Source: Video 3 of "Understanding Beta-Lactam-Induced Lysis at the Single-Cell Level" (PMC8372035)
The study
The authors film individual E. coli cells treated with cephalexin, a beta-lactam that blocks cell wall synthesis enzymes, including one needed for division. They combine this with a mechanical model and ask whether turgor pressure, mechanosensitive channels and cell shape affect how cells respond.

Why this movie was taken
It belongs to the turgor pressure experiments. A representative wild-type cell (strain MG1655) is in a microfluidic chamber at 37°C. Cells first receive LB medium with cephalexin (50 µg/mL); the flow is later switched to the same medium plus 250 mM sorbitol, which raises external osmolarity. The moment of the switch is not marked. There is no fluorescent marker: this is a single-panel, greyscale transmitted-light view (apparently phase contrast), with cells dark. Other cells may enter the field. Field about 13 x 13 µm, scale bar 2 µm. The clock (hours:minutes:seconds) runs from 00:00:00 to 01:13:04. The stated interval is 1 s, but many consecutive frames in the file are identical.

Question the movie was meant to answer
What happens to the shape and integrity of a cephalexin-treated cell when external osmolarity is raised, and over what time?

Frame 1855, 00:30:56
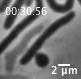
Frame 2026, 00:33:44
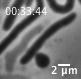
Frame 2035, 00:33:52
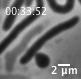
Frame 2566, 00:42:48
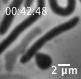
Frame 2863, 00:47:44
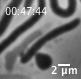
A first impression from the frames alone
A straight, tapered bulge flank persists for about 35 min, then gives way within 8 s. Frames: the bulge is nearly round until about 30 min, then becomes a teardrop with nearly straight flanks and a corner toward the rod. It keeps a straight flank even as it swells rapidly after 58.5 min. At about 65.5 min the flank rounds out within 8 s with little volume change. Established: a fluid membrane under uniform tension should round up. Inference: a load-bearing element (outer membrane, a torn peptidoglycan flap, or an adhesion to glass) forms or tightens late, then fails as a discrete event without lysis. Wall-defect tearing may therefore come in steps, with the inner membrane surviving a step.

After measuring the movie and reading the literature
A flattened bacterial bulge suddenly rounds up
In one antibiotic-treated bacterium held in sorbitol medium, a membrane bulge with a flattened side rounded up within 8 seconds, in one of five sudden jumps of the bulge whose cause could be slipping on a surface, a pull at its neck, or a failing layer, and was not tested.

The cause was not tested: no label, surface control or flow record exists for this movie, and this is one cell.

A cephalexin-treated E. coli cell pushes out a bulge that sorbitol flow keeps from lysing. The first reader saw its rod-facing side become straight, stay so for about 35 minutes and give way within 8 s, and suggested that a load-bearing element (outer membrane, wall flap or adhesion) had failed.

The snap is there. Flank curvature relative to the free side (1 = circle) rises from about 0.67 to 1.14 at frame 3929, a step about seven times the noise. The flank moves outward 0.23-0.31 µm while the rod box and a neighbouring ghost move about 0.1 pixel, although low-texture background and rod-top boxes read about 0.3. The cell does not lyse.

The history is less tidy. The side was already flatter than a circle before 30 min, flattened gradually to 0.49 and eased to about 0.6. The field jumps at 57:20, where the bulge becomes more waisted. Edge motion began three kept frames before the snap, and area had fallen about 6%.

The event has company. Five jumps of the bulge (0.84-1.43 pixels in 8 s, median step 0.18) occur at frames 3625, 3801, 3905, 3929 and 4097, with changes confined to the bulge outline. One of the five clearly releases the flank. None is a pure shift: all five also change shape more than the quiet steps tested. Earlier, from frame 2161 to 3425, the left edge stayed within about 0.2 pixel as the far edge advanced 2.4, but before that the same edge had moved 1.6.

A bulge pinned somewhere and slipping in steps is my best guess, at about 50% (inference). The pinning point may be the neck, the rod or the chamber surface; the movie cannot say. A failing membrane or wall collar stays at about 22%, because serial failure could also give several jumps. A flow change is a third option.

A side measurement: bulge and rod start about equally dark (21 versus 28), but from 58.5 min the bulge pales to 71 while the rod reaches about 35. They may no longer share contents freely; thickness and focus were not controlled.

The paper prints a still of the tapered bulge in Fig. 2A without comment, treats bulges as spheres, and shows flow detaching a bulge in another cell in Fig. S5B. I found no account of the snap or jumps in the passages read. The nearest opened work is on wall-deficient E. coli in shallow chambers and, as an analogy, synthetic vesicles. None of the five other movies can test a repeat. For this one bulge, the shape was not a simple sphere, which is a caution when fitting it as one.

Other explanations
1. Failure of a load-bearing outer membrane, peptidoglycan flap or collar: about 22%. For: long flat edge, sudden release, no lysis; serial failure of several links could also give several jumps, so the jump count does not exclude it. Against: the displacement of the whole outline in all five jumps is not what a purely local flank failure predicts.
2. Flow or pressure change, or contact with debris, moving a bulge tethered at its neck: about 15%. For: continuous flow (about 0.2 µL/h); a dark object appears at upper left in the 4097 step. Against: rod and ghost stay put. It could also trigger slips under the main reading.
3. Stage, focus, compression or tracking artefact for the snap: about 5%. Against: rod and ghost shifts about 0.1 px; the new shape lasts at least 9 kept frames. For: background and rod-top boxes read 0.3 px or more at 3929.
4. Leak or volume step, or something else: about 8%. The 6% area fall from 3897 to 3921 comes just before the snap.

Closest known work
Nearest on biology, PMC8372035 (source, opened): same cell in a still with a tapered bulge, and bulge detachment by flow. It does not give flank shape over time or jumps in what I read.

PMC7991099 (passages opened): E. coli made wall-deficient by penicillin G in a CellASIC device; outer membrane and confinement affect cell shape. Same: wall-deficient E. coli in a shallow chamber. Differs: images every 10 min in the displayed series; no flank snap in the passages read.

Nearest on mechanism, PMC12931262 (passages opened): stick-slip of synthetic vesicles driven by an internal particle, on a surface coated against adhesion. Same: stepwise vesicle motion. Differs: driven and not bacterial, so an analogy, not evidence.

PMC13597639 (listing only): adhered vesicles in shear flow.

Left as new: the timed flank release and five jumps in one bulge, without a proven cause.

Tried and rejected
- First curvature run: sign inverted, tracker lost at the 3441 jump; redone in a check.
- Rod movement at the jumps (rodmid box): contaminated, the box overlapped the bulge. A box without the bulge shows the rod still; perpendicular rod profiles move 0.25 px or less.
- "Near-rigid" sliding, in my first draft: narrowed, because all five jumps have shape residuals above the quiet steps.
- Surface adhesion as the specific cause: withdrawn to pinning in general, since glass and neck are not separated.
- Volume claims: not made; text clips the outline.
- Curvature after about frame 4100: too noisy to interpret.

